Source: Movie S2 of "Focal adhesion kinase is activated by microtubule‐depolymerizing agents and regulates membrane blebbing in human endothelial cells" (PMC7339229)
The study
The authors treat cultured human endothelial cells with IMB5046, a drug that depolymerizes microtubules, and ask what part focal adhesion kinase (FAK) plays in membrane blebbing. Blebs are rounded protrusions that form where the plasma membrane detaches from the underlying actin cortex, or where the cortex ruptures; they can expand and retract.

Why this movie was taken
It is a live test of a FAK inhibitor on drug-treated cells. Human microvascular endothelial cells (HMEC-1) were treated with 1 µM IMB5046 for 1 h, then exposed to 10 µM PF-228 (PF-573228, a FAK inhibitor). Single panel, greyscale; the images look like transmitted light, with no fluorescent marker mentioned for this movie. Olympus IX81 microscope, stage at 37°C. One frame every 5 s, 60 frames; the printed clock (min:s) gives time relative to PF-228 exposure and runs from 00:02 to 04:58. Scale bar 10 µm.

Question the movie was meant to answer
Does the surface or shape of IMB5046-treated cells change over the minutes after PF-228 is added, and if so, how and when?

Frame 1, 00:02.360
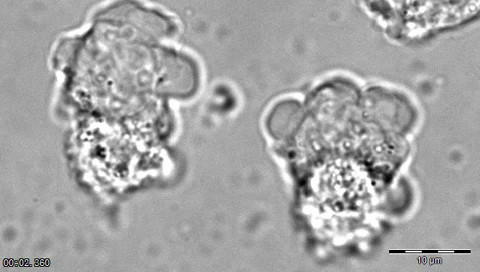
These are endothelial cells, which normally line small vessels as thin, spread sheets, held down by integrin adhesions where FAK signals and balanced by microtubules and a contractile actomyosin cortex. In other cells, losing microtubules releases GEF-H1, which activates RhoA and ROCK and so drives myosin II. The cortex then squeezes the cytoplasm, and where membrane detaches or cortex breaks, pressure inflates a bleb; actin and myosin later reassemble beneath the membrane and pull it back. IMB5046 probably acts through this route. PF-228 now tests whether FAK's kinase activity is needed to keep blebbing going.

At 2 s the inhibitor has had almost no time to act, so this is effectively the IMB5046 baseline. Both fully visible cells are compact and heavily blebbed, carrying several smooth, rounded lobes roughly 4–8 µm across. The lobes are clear and nearly free of granules, as expected if mainly cytosol has flowed in while organelles stay behind. Both cells are also lopsided: most blebs cluster around one end, while refractile, granular contents are packed into the other, perhaps where contraction is strongest. The third cell shows no obvious large bleb along its small visible portion. One frame cannot tell which blebs are growing, stalled or retracting.

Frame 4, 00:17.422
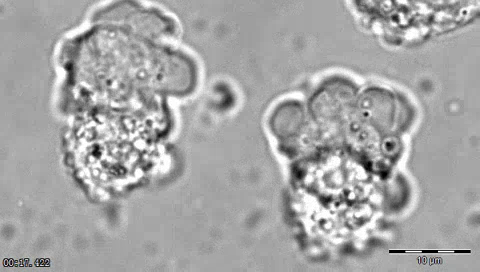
The cells largely hold their bleb-covered shape while their contents rearrange, so the IMB5046 state persists 17 s into PF-228. Retraction is slight and local: the right cell's outer lobe, on the side away from its small flank bleb, draws in by about 0.4 µm, and the small bleb on the flank of the left cell flattens toward the body. The other large lobes barely change. In other cells, blebs typically inflate over tens of seconds (PMC9337749), after which a cortex re-forms and can stall or retract them, so most of these lobes may be near a plateau, with cytoplasmic pressure balanced by membrane tension and that cortex.

Inside the right cell, vesicles and granules shift over seconds, and some now appear near the bleb bases. Diffusion or contraction-driven cytoplasmic flow could move them without microtubule tracks, though a small focus change may add to the effect. The partly visible third cell pushes its margin outward by roughly 1–2 µm, by local protrusion or by shifting position. None of this can yet be credited to FAK inhibition.

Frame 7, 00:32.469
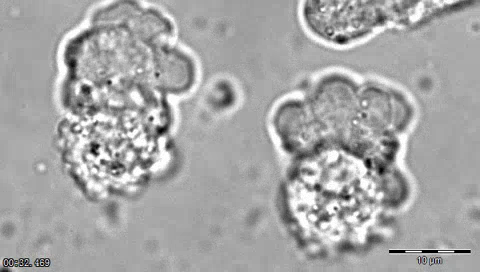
The blebbing machinery is still active half a minute into PF-228: the partly visible third cell inflates a new smooth, rounded bulge beside its old blebbed tip, reaching about 6 µm outward. A little over half of this advance comes in the first 5 s and most of the rest in the next 5 s, after which it slows sharply. That burst and plateau fit pressure-driven bleb growth, probably where the cortex has weakened. The bulge is at first almost free of granules, then fills with them, so cytosol has probably entered first and organelle-bearing cytoplasm followed. The cell's adjacent margin draws inward and its small bleb disappears, perhaps because contraction there feeds the bulge. This favours local protrusion over a shift of the whole cell for the earlier margin advance.

The right cell keeps its main lobes, though the outer side lobe draws in by another 0.6 µm. On its opposite flank, a round vesicle-like profile gives way to a dark, crumpled edge, possibly re-formed cortex contracting. Bleb growth and retraction thus coexist, with no uniform inhibitor response yet.

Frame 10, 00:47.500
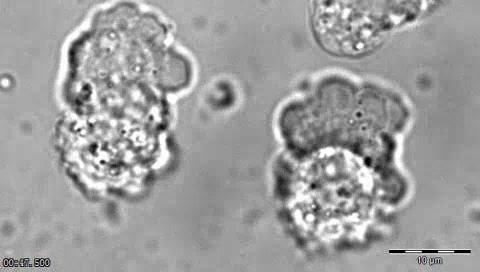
The third cell is still protruding: its bulge moves out another 1.2 µm or so, slowing to a halt by the end, while both flanks draw in by about 1 µm or more. Granules continue to fill the tip, so contraction behind it is probably pushing cytoplasm forward, though a sideways shift of the cell could contribute. Its edge loses its bright halo while its neighbours keep theirs, suggesting the margin has thinned or changed height.

The right cell keeps its lobes but remodels them. The outer lobe opposite the crumpled edge draws in by another 0.7 µm, continuing a steady retraction of about 2 µm per minute that has run since the start, and the crumpled edge consolidates into a dark fold, consistent with cortical contraction. On the flank away from that fold, a small dark bulge widens by about 1.5 µm beside the granular body, so local expansion continues. In the left cell, the upper lobe shrinks slightly and wrinkles at its shoulder, and vesicles become visible in the clearer region. Retraction is modest and still uneven, so no FAK-inhibitor effect is established.

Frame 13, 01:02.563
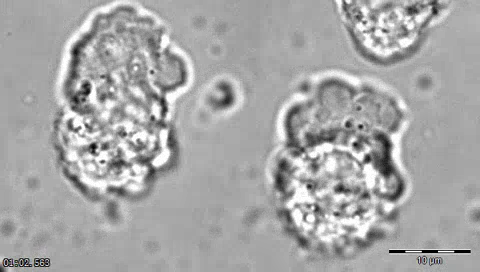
The third cell's exposed end now swings sideways rather than simply extending. Its near flank draws in by about 3 µm, the opposite flank moves outward, and the tip travels roughly 4 µm laterally but advances less than 1 µm. The tip narrows, and granules move with it behind a thin, granule-poor rim. Asymmetric cortical contraction could be squeezing cytoplasm toward the yielding side, but displacement of the whole cell would look similar, so the sideways shift I treated as secondary now dominates.

In the two fully visible cells, several lobes shrink slightly: the outer lobes on both sides of the right cell's bleb cluster and the left cell's side lobe each draw in by about 0.5–0.8 µm. The right cell's dark fold thickens and lengthens, while dark granules gather near the bleb bases, consistent with contraction and internal flow. No large new bleb appears. Retraction is becoming more widespread, but is too small to credit to FAK inhibition.

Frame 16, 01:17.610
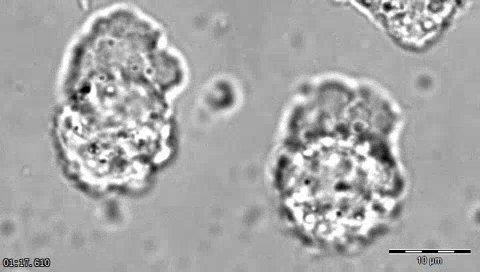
The right cell is slowly taking its bleb cluster back in, and the contrast between clear lobes and granular body is fading. The outer lobes on either side draw in by about 0.5 µm or more, bright granular material spreads into their bases, and the two dark granules there shift toward the body. The cortex is probably re-forming and contracting around the lobes as cytoplasm mixes across the bleb necks, though a focus change could add to the new texture. The dark fold shortens, and the flank bleb below it, present since the start, becomes shallower as granules reach it. The bulge that widened on the opposite flank keeps its extent, so that expansion has lasted.

In the left cell, small vesicles appear deeper in the clear upper region, while its side lobe draws in by about 0.5 µm and the opposite pole hardly moves.

The third cell's tip swings another 4 µm sideways, slowing, and now withdraws about 1.5 µm, faster in the last 5 s. Its granules move with it, favouring displacement or turning of the cell over bleb retraction. No large new bleb appears, a possible early shift toward retraction, but it is too gradual to credit PF-228 yet.

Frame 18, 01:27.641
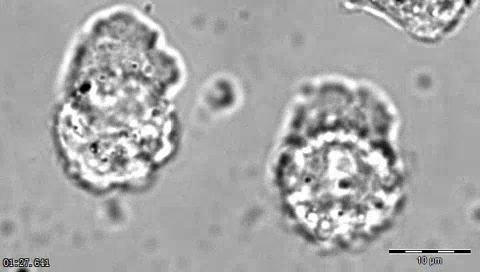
The two fully visible cells keep slowly reabsorbing blebs, with no large new ones inflating. The right cell's outer lobe above the dark fold draws in by about 0.5 µm, while the fold narrows and the small bulge beneath it shrinks around a vesicle-like profile. The left cell's side lobe pulls in slightly and its notch with the upper lobe becomes shallower. Re-formed, contracting cortex probably drives both changes.

In the right cell, refractile granules now form a sharper arc at the bleb bases, so my earlier suggestion that bleb and body contents were mixing looks too strong. That boundary may still hold organelles back. A bright zone around a round profile, perhaps a vacuole, emerges inside the body, although a focus change could also reveal it.

The third cell's tip withdraws another 1.2 µm or so while swinging about 2 µm sideways, its contents following. Whole-cell displacement or turning remains likely. Retraction is consistent but gradual, with no abrupt response to PF-228.

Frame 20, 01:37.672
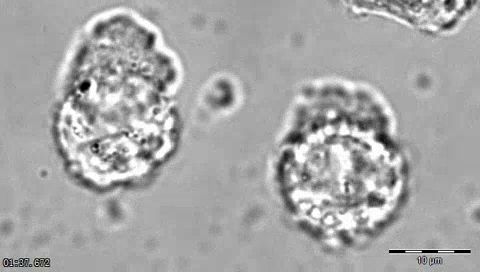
The right cell is shortening its bleb cluster while its body rounds out, as if cytoplasm were being returned from blebs to body. The blebs' outer edges draw in by about 0.3–0.5 µm, and the granule arc at their bases advances roughly 0.7 µm into them, squeezing the clear zone from both sides. The arc stays intact, so contents still are not mixing freely. The dark fold compacts, and the small bulge below it blends into a smoother flank that moves out about 0.5 µm. Cortical contraction around the blebs with relaxation of the flank would explain this.

A broad, curved outline emerges inside the body, possibly the nucleus. The vacuole-like profile I noted last time is lost within 5 s, so it was probably a passing focal view.

The left cell's side lobe retracts about 0.5 µm. The third cell withdraws another 1 µm, steadily, still shifting sideways. Retraction continues without large new blebs, but its pace gives no clear sign of a PF-228 response.

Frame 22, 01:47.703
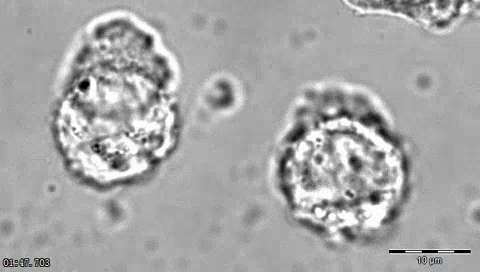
The right cell's bleb cluster keeps collapsing as its body approaches a sphere. The outer lobe on the side of the dark fold loses its shoulder by almost 1 µm, mostly in the last 5 s, while the granule arc advances another 0.5–0.7 µm and becomes a smoother, more continuous boundary. Cortical contraction around the blebs is probably returning cytosol to the body. The curved internal outline advances with the arc and now surrounds a distinct dark spot, perhaps a nucleolus, which strengthens the nuclear reading, though focus may sharpen it.

At the opposite end, a shallow, clear bulge appears where the rim had been dark. If it is a small new bleb, pressure is still finding weak cortex, so blebbing has not stopped.

The left cell's side lobe draws in about 0.5 µm, and a similar curved boundary emerges between its body and clear region. The third cell withdraws about 0.5 µm, with little further sideways swing. Rounding is strengthening, but PF-228 cannot yet be credited.

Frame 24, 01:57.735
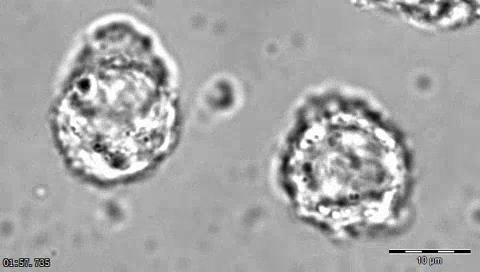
The right cell has nearly reabsorbed its bleb cluster, leaving a low, scalloped cap on a rounded body. The cap's outer edge draws in by roughly 0.3 µm while the granule arc advances, and the separate dark patches at the bleb bases join into a more continuous crumpled rim, mostly in the last 5 s. Re-formed actomyosin cortex gathering slack membrane as cytosol returns to the body would explain this. The spot I suggested might be a nucleolus blurs, so that identification remains weak.

At the opposite end, the shallow bulge pushes out by another 1–1.5 µm and rounds into a distinct clear bleb, so pressure still inflates membrane over weak cortex even as the large lobes disappear.

The left cell lags, its upper lobe drawing in only about 0.25 µm while a rounded, perhaps nuclear, boundary sharpens beneath it. The third cell withdraws another 0.5 µm or so, its granules crowding toward the margin. Net retraction now involves all three cells. In a companion movie of cells given IMB5046 alone, large lobes persist or enlarge over the same two minutes, so a PF-228 effect is plausible, though only two cells are fully visible in each movie.

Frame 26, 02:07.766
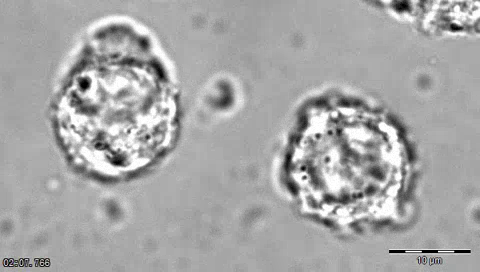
The right cell has now almost finished absorbing its bleb cluster. Its scalloped cap flattens into a smoother, fairly even dark rim, with most of the shape change in the first 5 s, and bright granular contents fill the former bleb bases nearly to the edge. The organelle barrier there has largely gone, as expected if cortex has re-formed at the surface and contraction has returned the cytosol. Several dark granules resolve just inside, through cytoplasmic flow or a small focus change.

At the opposite end, the small clear bleb persists and its rounded edge stands out more, without clearly enlarging. Some membrane there is probably still poorly supported by cortex.

The left cell keeps a smaller upper lobe, drawn in by only about 0.3 µm, while the boundary beneath it sharpens and still excludes granules.

The third cell reverses its withdrawal: a new, smoother stretch of margin with a dark granule behind it appears beside the scalloped edge, about 1 µm farther out. My "net retraction" in all three cells no longer holds. Local protrusion could produce this, or the cell may be shifting or turning. The cells remain unsynchronised, which argues against a simple, uniform PF-228 response.

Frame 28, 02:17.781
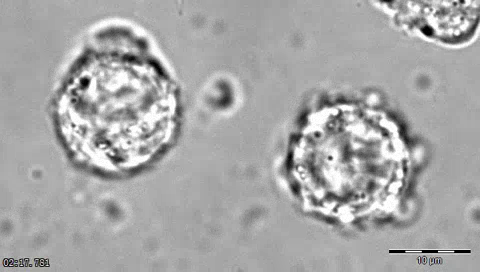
The right cell is switching from a few large lobes to small blebs scattered around its rounded body. A bead-like bleb about 1.5 µm wide appears on the newly smoothed cap within 5 s and persists; a second, slightly larger one emerges on the flank in the next 5 s, and the rim between becomes more jagged. The older bleb at the opposite end persists without clear growth. Contractile pressure is probably escaping at several weak points, with a stiffer re-formed cortex or tighter membrane attachment keeping each bleb small. My reading of near-completed absorption therefore did not mark an end to blebbing.

The left cell's clear lobe is squeezed from both sides: the granular boundary advances about 1 µm while the outer edge draws in about 0.3 µm, consistent with cytosol returning to the body.

The third cell pushes its new margin out by another 1.1 µm as a broad, smooth dome with a dark, granule-poor rim, while its older scalloped edge remains alongside. The dark granule travels 3–4 µm sideways, back against the earlier swing. The dome resembles this cell's rapid bulge of half a minute into the movie, so pressure-driven protrusion is likely, with sideways displacement of the cell adding to it. Blebbing has clearly not stopped under PF-228.

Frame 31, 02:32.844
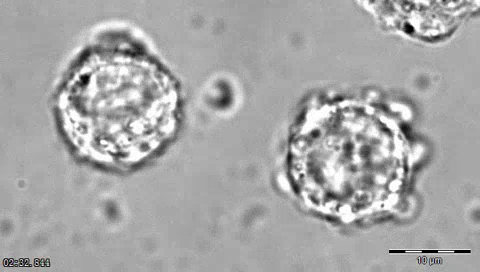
The right cell keeps opening small blebs as its large ones disappear, so pressure and weak cortex persist two and a half minutes into PF-228. A new bleb, roughly 3 µm across its long side, bulges from the flank between the two recent ones within a single 5 s step and then changes little. Its low, broad shape suggests a strip of membrane lifting off, with attachments at its edges limiting its spread. The neighbouring blebs persist, while a bulge on the opposite flank becomes more distinct. With several blebs lasting 10 s or more, any cortical reassembly beneath them has not yet pulled them in.

The left cell still expresses contraction mainly as retraction: granular contents advance about 0.7 µm into its clear lobe, whose outer edge draws in by about 0.4 µm. Its opposite end pulls in by roughly 0.6 µm and turns angular, perhaps because the cortex contracts unevenly.

The third cell's dark granule moves another 2 µm sideways, slowing, as its tip withdraws slightly. PF-228 has not stopped bleb formation by this point.

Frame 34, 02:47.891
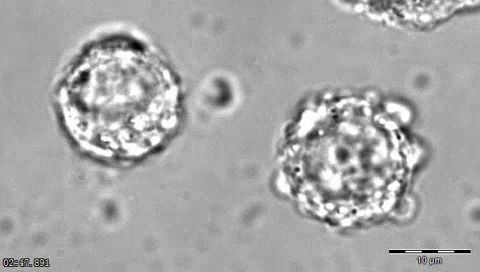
The left cell has almost finished taking back its large bleb, while the right cell roughens over more of its surface, so the two cells now express contractility differently. In the left cell, the clear lobe narrows into a thin dark cap over the 15 s, at a steady pace: granular contents advance into it as its outer edge draws in by about 0.35 µm. The angular opposite end pulls in by roughly 0.5 µm, equally steadily, and becomes rounder. Contracting cortex at both poles is probably driving the cell toward a sphere.

The right cell's older blebs persist, and the flank above its bulge, previously a smooth dark rim, moves out about 0.5 µm and turns knobbly as granules reach its edge. Cortex there has probably weakened locally. A dark central spot sharpens, but focus may explain it.

The third cell withdraws by 1–1.5 µm while shifting sideways. These divergent behaviours still point to no uniform PF-228 effect.

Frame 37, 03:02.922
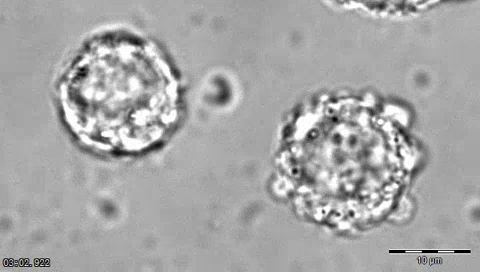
The left cell rounds up further as its last bleb disappears. The dark cap thins as granular contents press closer to its edge, and both ends still draw in, by about 0.2 µm at the cap and 0.5 µm at the opposite pole. Internal landmarks shift only about 0.2 µm toward the cap. Contraction at both poles therefore still fits, stronger at the end away from the cap.

The right cell still supports blebs three minutes into PF-228. The bulge at its flank pushes out by about 1 µm and rounds into a near-spherical bleb, mostly within 10 s, so pressure still finds weak cortex; the older blebs persist without clear retraction. The whole cell has also begun to slide toward that flank, by about 0.5 µm, so part of the advance is displacement. The central dark spot gives way to two smaller ones, making a single nucleolus less convincing, though focus could be responsible.

The third cell withdraws about another 1 µm while shifting sideways, mostly in the first 10 s. The cells still diverge, with no uniform PF-228 response.

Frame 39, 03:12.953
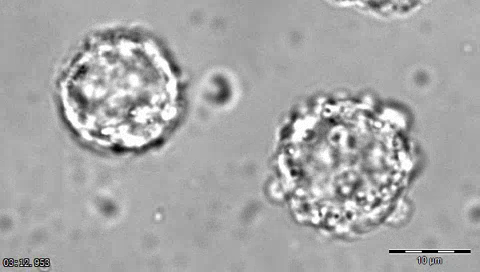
The right cell has settled into a persistent small-bleb state. Its established blebs remain without clear retraction, so pressure and membrane tension at these sites are probably near balance. The near-spherical flank bleb lies about 0.6 µm farther out, but the cell's internal landmarks shift roughly 0.3 µm the same way, so only part of that is growth. The slight inward movement of the bleb on the opposite flank is similarly explained by displacement. The two dark central spots persist as a pair, one now ringed by a bright halo, and still cannot be identified.

The left cell's smooth dark cap becomes mottled and finely uneven, mostly in the last 5 s, while the opposite pole draws in by about 0.4 µm. Its membrane may be wrinkling, or tiny blebs may be starting as the right cell's did after its lobes disappeared; no distinct bleb is resolved yet.

The third cell's flank withdraws abruptly in the first 5 s, then pauses, with little change in its tip. PF-228 has still not abolished the blebs.

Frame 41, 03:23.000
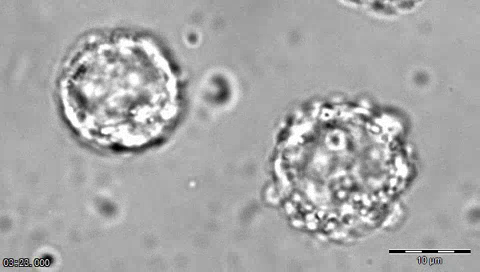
The right cell keeps its small blebs 3 min 20 s into PF-228 while the whole cell slides toward its near-spherical flank bleb. Outline and contents move together by about 0.6 µm in these 10 s, so most of that bleb's apparent advance is displacement. Sliding on this scale suggests weak adhesion, though what drives it is unclear. At the older flank bulge, the sharp dark line along its base breaks up as granules crowd up to it, while its outer edge flattens slightly but barely moves. Cortex left at the bleb base may be disassembling as new cortex forms under the membrane, although a small focus change could also blur the line. A dark granule also appears in the bright bulge near the opposite pole.

One central dark spot gains a complete bright ring as its partner fades, which favours a vesicle or vacuole over paired nucleoli.

The left cell's cap remains finely uneven, with no distinct bleb. The third cell's near flank withdraws about 1.5 µm, but its tip hardly moves. PF-228 has still not cleared the blebs.

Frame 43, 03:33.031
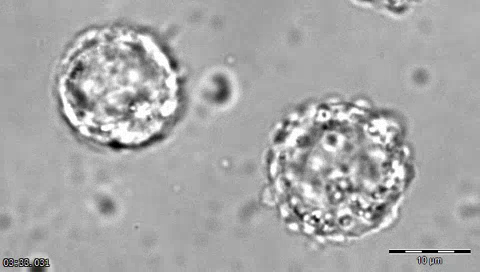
The right cell is taking back one of its persistent small blebs. The clear bleb on the flank opposite the near-spherical one loses its rounded shoulder and flattens into a thin strip along the cell edge, mostly in the first 5 s. Contractile cortex re-forming beneath its membrane would explain this.

The near-spherical bleb also becomes less prominent. It barely moves while the cell's contents shift about 0.5 µm past it and the margin beside it moves out roughly 1 µm, only about half of which is displacement. Cytoplasm may thus be filling in around the bleb, rather than the bleb itself being pulled in. Small bead-like blebs persist on the cap, so pressure still finds weak cortex.

The central ringed profile keeps its shape as it moves with the cell, supporting a vesicle or vacuole.

The left cell shifts slightly toward its cap without a distinct bleb, and the third cell's near flank withdraws about 1.6 µm, mainly in the last 5 s. Some small blebs are now resolving, but no general PF-228 effect is established.

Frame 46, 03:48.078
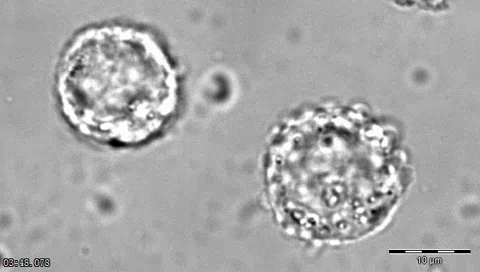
The right cell keeps rearranging its small blebs instead of clearing them, so cortical strength is still uneven nearly 3 min 50 s into PF-228. Its body shifts about 0.5 µm toward the near-spherical flank bleb, which fades into the margin beside it. On the opposite flank the outer membrane stays almost in place, leaving a clear, angular pocket about 1–1.5 µm deep with granules held behind its base. Organelles and cortex have probably drawn away from the membrane there, so this is less a burst of inflation than a widening gap. A small bleb beside it stands out more, while the adjoining edge smooths into an even arc, perhaps through cortical tension.

The central profile's bright ring becomes lopsided, weakening the vesicle reading, though focus may contribute.

The left cell stays round without a distinct bleb. The third cell shifts about 4 µm sideways at a fairly steady pace, exposing a flatter, scalloped edge, which favours movement or turning. Blebbing persists without a uniform PF-228 response.

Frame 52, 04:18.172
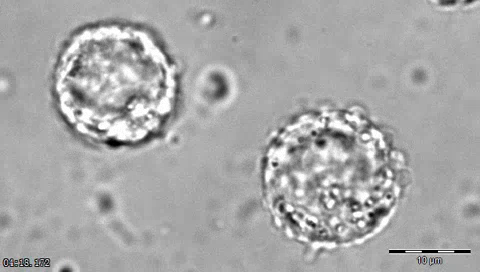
The right cell has reached a slow, nearly steady state: small blebs persist around a spherical body, with no wave of retraction more than four minutes into PF-228. Its contents and margins shift together by roughly 0.5–1 µm away from the clear flank pocket, so most of the apparent edge movement is displacement. The pocket's outer membrane follows, its angular outline softens, and granules still stop at its base, consistent with pressure and membrane tension evening out its shape without clear expansion. The lobed bleb beside it becomes more distinct, and the bead-like cap blebs remain, so the cortex probably still has weak sites. Vesicles resolve near the margin, although focus could reveal them.

The left cell stays round and essentially unchanged, with no distinct large bleb, suggesting its cortex now contains the pressure. The third cell shifts another 4–5 µm sideways and withdraws about 0.5 µm, continuing its displacement. Stability in both fully visible cells gives no new evidence of an abrupt PF-228 effect.

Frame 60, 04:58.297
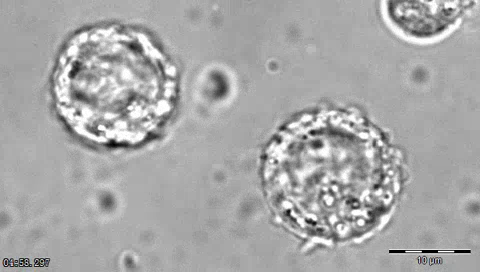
The two fully visible cells finish as rounded bodies without their large blebs. The right cell's remaining small blebs also recede: the cap bumps and flank lobes flatten gradually by about 0.5 µm or less, and the lower flank becomes more even, probably as cortex re-forms beneath the membrane. A few low blebs remain. The left cell stays bleb-free, and its dark polar patch thins slightly.

The third cell behaves differently. Small rounded blebs appear along its edge by 04:43, and within the next 5 s a smooth dome about 8–9 µm wide bursts out beside the old scalloped edge, roughly 2.5 µm beyond it. The dome then widens to about 10 µm with little further advance. The burst, the plateau and the old edge persisting alongside fit pressure-driven bleb growth better than turning or drifting, so nearly five minutes of PF-228 has not abolished blebbing in this cell.

My repeated emphasis on divergent timing understated the shared outcome in the other two: both lost their large lobes over roughly 2–3 minutes. In a companion movie of cells given IMB5046 alone, large lobes persist and enlarge over five minutes. The contrast fits FAK activity helping to sustain blebbing, perhaps through RhoA and ROCK, but so few cells cannot exclude handling effects or chance. Neither cell respreads, so bleb loss occurs without visible recovery of adhesion or flat shape.

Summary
Microtubule loss probably raises RhoA–ROCK–myosin contractility, as with another microtubule-disrupting drug in endothelial cells (PMC7303175), so pressure inflates blebs where cortex is weak or membrane detaches. At 00:02 both fully visible HMEC-1 cells are elongated (about 23 µm) and polarised: clear lobes cluster at one end, refractile granules at the other. Retraction is gradual: one lobe of the right cell draws in at about 2 µm per minute from the first seconds, and the others follow by 01:02, probably as contractile cortex re-forms beneath them and returns cytosol to the body. The right cell absorbs its large lobes by about 02:07. It also opens small, scattered blebs, one by 01:57 and more from 02:17 to 02:32, so pressure still finds weak sites. The left cell follows later, its last lobe narrowing to a thin cap around 02:47. By 03:12 it is round and smooth-edged, while the right cell is round but knobbly and slides 3–4 µm between 02:33 and 04:18. The right cell's small blebs mostly flatten by 04:58. Both cells end as near-spheres, about 15 and 17 µm across, without respreading. The third cell, only partly in view, pushes out smooth domes at 00:22–00:32, about 02:12 and 04:48, and shifts or turns between them.

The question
Yes: both fully visible cells lose their large blebs and round up within 2–3 minutes of PF-228 exposure (00:02, 01:17, 02:07, 03:12). Their projected outlines shrink by roughly 38% and 30% over the movie. In the companion movie of cells given IMB5046 alone, the two outlines instead grow by roughly a third and large lobes persist for five minutes. This comparison supports FAK activity sustaining the large blebs, but does not prove it: there are two full cells in each movie, the companion cells start in a different shape, and neither movie shows a pre-addition sequence or a vehicle addition. Inhibition is also incomplete. The right cell makes new small blebs before most recede, and the third cell inflates a wide dome within 5 s near the end. The flat, spread shape is not restored.

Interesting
First, the right cell replaces large, clustered lobes with small, scattered blebs (02:17–03:12). Its cortex may have become more uniform, or its membrane more tightly attached, while pressure persisted. I am confident of the switch but not its cause; imaging F-actin, myosin and ezrin with a membrane marker would test this.

Second, both cells lose polarity: granules concentrated at one end finish as a peripheral band around a clearer centre, perhaps the nucleus. Cortical tension may have become symmetrical. Round bodies ringed by blebs also occur with IMB5046 alone, where they later become polarised again, so a smooth surface is more telling than roundness. I am fairly sure of the redistribution, although focus affects it; nuclear and organelle dyes with z-stacks would help.

Third, the large blebs disappear without respreading, while the right cell slides and the third cell shifts and keeps bulging. Bleb control and adhesion may be separable, or adhesions may already be weak: focal adhesions are disrupted in endothelial cells made to bleb by another microtubule drug (PMC7303175). PF-228 could weaken them further. The absence of respreading and the sliding are clear; weak adhesion is a guess. Interference reflection imaging, paxillin labelling and drug washout, with vehicle controls and more cells, would test it.

